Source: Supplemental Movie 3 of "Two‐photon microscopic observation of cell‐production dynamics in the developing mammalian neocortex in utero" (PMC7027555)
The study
The authors set up two-photon imaging of neural progenitor cells in the cerebral cortex of living mouse fetuses. The fetus stays in the uterus of the anaesthetised mother and is viewed through a small window in the uterine wall and amniotic membrane, with its scalp intact. They compare what they see with slice culture and fixed tissue.

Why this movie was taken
It follows nuclei close to the apical (ventricular) surface of the dorsolateral cerebral wall in an embryonic day 13 H2B-EGFP mouse, with no experimental treatment. H2B-EGFP labels the chromatin of all cells, shown here in grey, so nuclei and condensed chromosomes are visible. It is a single panel, an en face optical section parallel to and 5 µm from the apical surface. The field is about 60 × 60 µm. The printed clock runs from 0 to 60 min in 7 frames (about 10 min apart if evenly spaced; the interval is not stated for this file). Cyan, magenta and green circles are the authors' marks on nuclei of interest.

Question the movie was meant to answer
What do progenitor nuclei near the apical surface do over one hour in utero, and how does this compare with culture?

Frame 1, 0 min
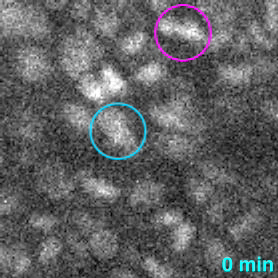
The tissue is the ventricular zone of the embryonic day 13 cortex, a pseudostratified epithelium of progenitors that stretch from the ventricular surface toward the pia. From other work, their nuclei make DNA away from the ventricle, descend in G2, round up and divide at the apical surface, and then the daughter nuclei move back up in G1 (interkinetic nuclear migration). An optical section 5 µm from that surface therefore samples the mitotic zone, together with nuclei arriving, leaving or passing through. H2B-EGFP marks chromatin, so its brightness and shape report how condensed the chromosomes are. The experiment asks how these steps run over an hour with the mother's circulation intact.

The zone is already active. One circled cell holds its chromatin in a dense bar about 11 µm long and 3.5 µm wide, probably a metaphase plate seen edge-on; if so, its spindle lies roughly parallel to the ventricular surface. A second, unmarked cell next to the central circled nucleus also holds a compact bar, about 7 by 3 µm with a darker surround, so it is probably in metaphase too. The central circled nucleus is broader and more diffuse and has not formed a compact plate; it may be in G2 or early mitosis. Beside it, two very bright chromatin masses lie together, possibly separating sister sets or new daughters, though two neighbouring cells could look the same. Dimmer, rounder nuclei elsewhere are probably interphase, or partly out of the focal plane.

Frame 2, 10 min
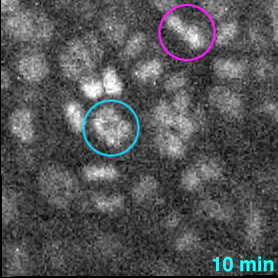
Several progenitors are at different steps of mitosis, and one has now separated its chromosomes. The unmarked bar beside the central nucleus has been replaced by two parallel bars about 6.5 µm apart, centred on its old position and facing each other, as expected of sister sets in anaphase or telophase. The study's own five-minute recording of these same cells follows the two bars as daughters, with a single plate still present at 5 min, so separation fell between 5 and 10 min. Both bars lie in this section, so the spindle was probably near-parallel to the ventricular surface; the fainter one may sit slightly off-plane. The sister sets lie about 20° from the bar's first angle, so the plate probably turned before it split.

The diffuse circled nucleus now has coarse bright clumps around a dimmer centre, which suggests condensation in prophase or prometaphase. The other circled cell keeps an undivided plate, now about 20° steeper. Complex spindle rotation before division is known from cortical slice cultures (PMC7446295), though tissue motion could contribute. The bright neighbouring pair is now clearly two compact masses, favouring recent sisters. Dimming in the lower field may partly reflect a focal shift.

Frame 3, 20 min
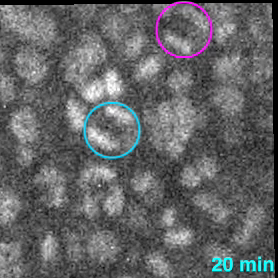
Both circled progenitors have now separated their chromosomes. Each holds two parallel chromatin bars about 6.5 µm apart with a dark gap between, as expected in late anaphase or telophase. In the cell that already had a plate, the sister sets moved apart roughly perpendicular to it, so its last orientation predicted the division axis. With both sets of each pair in this thin section, the two spindles lie close to parallel with the ventricular surface; whether the cell bodies have cleaved cannot be seen with a chromatin marker.

The other cell went from clumped chromatin to separated sets within one interval, so it aligned and split its chromosomes between frames. That makes prometaphase, or a tilted plate, likelier than prophase at 10 min.

The daughters of the earlier division are still compact and about 7 µm apart. The upper one has hardly changed shape, but its sister has turned by about 70° and shifted slightly sideways, so the two no longer face each other. The turn shows that this daughter is free of the spindle's alignment, and neighbours may be pushing it. A third nucleus has appeared beside the turned sister, either rising into the mitotic zone or brought in by a small focal shift. The bright compact pair stays together, compatible with sisters after division, and more nuclei appear in the lower field, possibly from the same shift.

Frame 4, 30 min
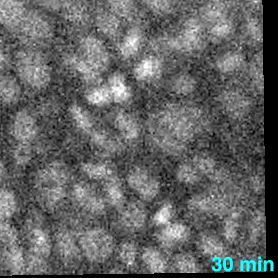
The marked progenitors are probably leaving mitosis. In the central pair, both sister sets are dimmer: the upper one has broadened into a mottled oval, and the lower one is now a faint streak that merges visually with the elongated nucleus beside it. They remain about 6-7 µm apart, so the rapid anaphase separation seems to be over. Loosening of the chromatin as nuclei re-form would explain the fading, but the nearby compact pair stays bright, so a small local change in depth is a real alternative to decondensation. The other marked division no longer shows two clear bars, only broader chromatin near its former site, so its daughters cannot be followed confidently.

The daughters that had separated by 10 min are still compact and about 6 µm apart, one bar-like and the other turned across it, at least 20 min after their chromosomes parted. New daughters here can therefore keep dense nuclei beside the ventricle for some time. By that standard the long-bright compact pair remains compatible with recent sisters, although unusually condensed neighbours or dying cells are also possible. Between the two older daughters a broad nucleus stays diffuse. Two nuclei near the compact pair have brightened, through condensation or movement into the section.

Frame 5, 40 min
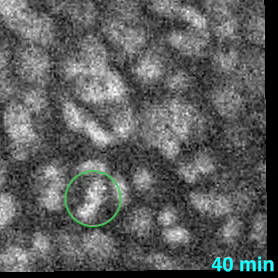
A new progenitor has entered mitosis. Where a broad, diffuse nucleus lay at 30 min, the newly circled cell now holds a bar of chromatin about 10 µm long and 3.5 µm wide, probably a metaphase or late prometaphase plate seen edge-on. In the study's five-minute recording of the same cells the chromatin is already elongated at 35 min, so condensation took only minutes. The dark zone around the plate fits a rounded mitotic cytoplasm. If the plate holds this angle, the spindle lies near-parallel to the ventricular surface.

The two compact nuclei curving along this cell's edge are the daughters of the division seen at 10 min. They are now nearly 8 µm apart, with the new mitotic cell beside and between them, so its rounding may be pushing them aside. At least 30 min after separating they are still beside the ventricle and still compact, so one progenitor enters mitosis before the previous daughters have cleared the space.

The upper central daughter stays broad, but its sister is again a bright bar about 6 µm away, so that sister's fading at 30 min was probably partly a depth change rather than decondensation. At the first plate-bearing cell's division site, two elongated chromatin masses can again be seen about 5.5 µm apart, centred where its sister sets lay at 20 min, and are probably its daughters. The long-bright compact pair has blurred into broader nuclei, by chromatin loosening or by neighbours moving in.

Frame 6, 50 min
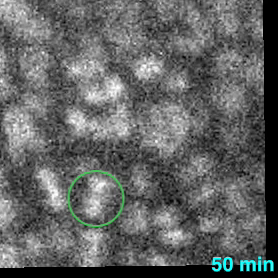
The newly marked progenitor is still holding its chromosomes at or near metaphase, without clear anaphase. Its bar remains single and of similar length, but is broader, uneven and about 10° steeper. The two bright patches lie along the bar, whereas anaphase sets should part across it, so a tilting or rotating plate fits better. The small net change hides a larger swing: in the study's five-minute recording, the bar at this site lies almost crosswise at 45 min before returning near its earlier line at 50 min, although a focal shift could contribute to that view. The first plate-bearing cell also stayed undivided across one ten-minute interval. Mean metaphase in embryonic day 11.5 slices is about 5 min (PMC9337762), but late prometaphase and age differ here, so this is not evidence of delay.

The daughters of the 10 min division have now largely left this section. One can no longer be detected and only a faint trace of the other remains, while the mitotic chromatin beside them stays bright, which argues against a simple loss of focus. They have probably begun moving back from the ventricle, though one plane cannot show the direction.

Beside the marked cell, chromatin that formed two soft masses at 40 min is now a bar about 10 µm long and 3 µm wide, probably another progenitor reaching metaphase.

The lower central daughter is no longer distinct as a bar; the compact patch near it is the elongated neighbour that lay alongside it earlier. Decondensation, or a move out of the section, is plausible.

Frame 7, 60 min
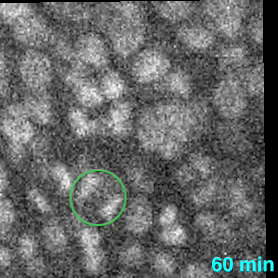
Two neighbouring progenitors have separated their chromosomes within the same interval, so division at this surface continues through the hour. In the marked cell, two parallel bars about 7 µm apart replace the single plate, centred close to its old position, as in late anaphase or telophase. They lie roughly 25° from the plate's last angle, so the plate probably rotated further before the split. The uneven bar at 50 min was therefore a late, turning metaphase or prometaphase, seen undivided for at least 10 min. The study's five-minute recording shows the same picture already at 55 min, so both separations may have been complete within about 5 min of the undivided plates.

Beside it, the other bar was a metaphase plate: two thinner bars now flank its former site, about 7 µm apart. Both spindles appear to lie near-parallel to the ventricular surface, yet their axes are almost perpendicular within that plane. These neighbours thus share a planar division but not a direction.

A further cell next to the marked one now holds a bar about 10 µm long and 4 µm wide, similar in size to the earlier plates, so it is probably the next to reach metaphase. The daughters of the 10 min division can no longer be made out here, which fits nuclei that have moved away from the ventricle.

The earlier central daughters are now probably among the broader, rounder nuclei there, although crowding prevents firm identification. Neither cleavage nor daughter fate can be read from chromatin alone.

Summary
The ventricular zone works as a shared division surface: progenitors condense, align and separate their chromosomes next to the ventricle while neighbours' nuclei crowd around them. H2B-EGFP shows five chromosome separations within the hour.

At 0 min one marked cell and one unmarked cell held plate-like bars, and the central marked cell a diffuse nucleus. The unmarked cell had separated its chromosomes by 10 min. The central cell had clumped chromatin at 10 min, and both marked cells had paired, separated sets by 20 min. The central sister sets later became less distinct, probably by decondensing, although depth changes blur this reading.

The daughters of the 10 min division stayed compact beside the ventricle until at least 40 min, one of them turning by about 70°. They had largely left the section by 50 min. A third marked cell formed a plate beside and between them by 40 min, still undivided at 50 min. It and an adjacent cell both had separated sets in the 60 min frame, when another plate-like bar lay next to them. All five sister pairs lay within the thin section, so their spindles were probably near-parallel to the ventricular surface.

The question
The movie answers the question partly. It shows clearly that progenitors complete chromosome separation near the apical surface in utero, with one new division in the 10 min frame, two at 20 min and two at 60 min. Undivided plates followed by separated sets show the order. Ten-minute sampling brackets anaphase onset but cannot time it closely. The study's five-minute recording of the same field narrows the first separation to 5-10 min. It shows one identical picture at 55 and 60 min, so the last two separations may be up to 5 min older than this clock says. Chromatin alone cannot show cleavage.

Departure after division is supported for one pair, because its nuclei vanish while plates beside them stay in focus. One plane cannot show that they moved toward the pia, and arrival from deeper tissue is not demonstrated. The comparison with culture is not answered, since no cultured tissue appears here. That needs matched slice movies. Slice work reports that sister nuclei usually leave one after the other (PMC4309187), a point that depth-resolved imaging in utero could test.

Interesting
1. At 60 min, adjacent cells divide in-plane along almost perpendicular axes, while the two circled cells separating at 20 min have nearly the same axis. Planar division may not impose one shared direction, or local crowding may set it. Confidence in the angles is moderate, but five divisions cannot establish a pattern. Map many axes against cell outlines with a membrane reporter.

2. The third marked cell's plate turns before separation. Its net change from 40 to 50 min is only about 10°, but the five-minute recording shows it nearly crosswise at 45 min. The spindle may still be finding its final orientation, as in slices, where spindles rotate and oscillate before division (PMC7446295). Confidence is moderate, as tilt or a focal shift could contribute. Image at one-minute intervals in 3D with a spindle-pole marker.

3. A new progenitor rounds up between two daughters that have not yet left, and those daughters move apart and then disappear from the section. Mitotic rounding may help push daughter nuclei away from the ventricle, or their departure may be independent. Confidence is low from one case. Follow many such trios in 3D, and test whether daughters without a mitotic neighbour linger longer.

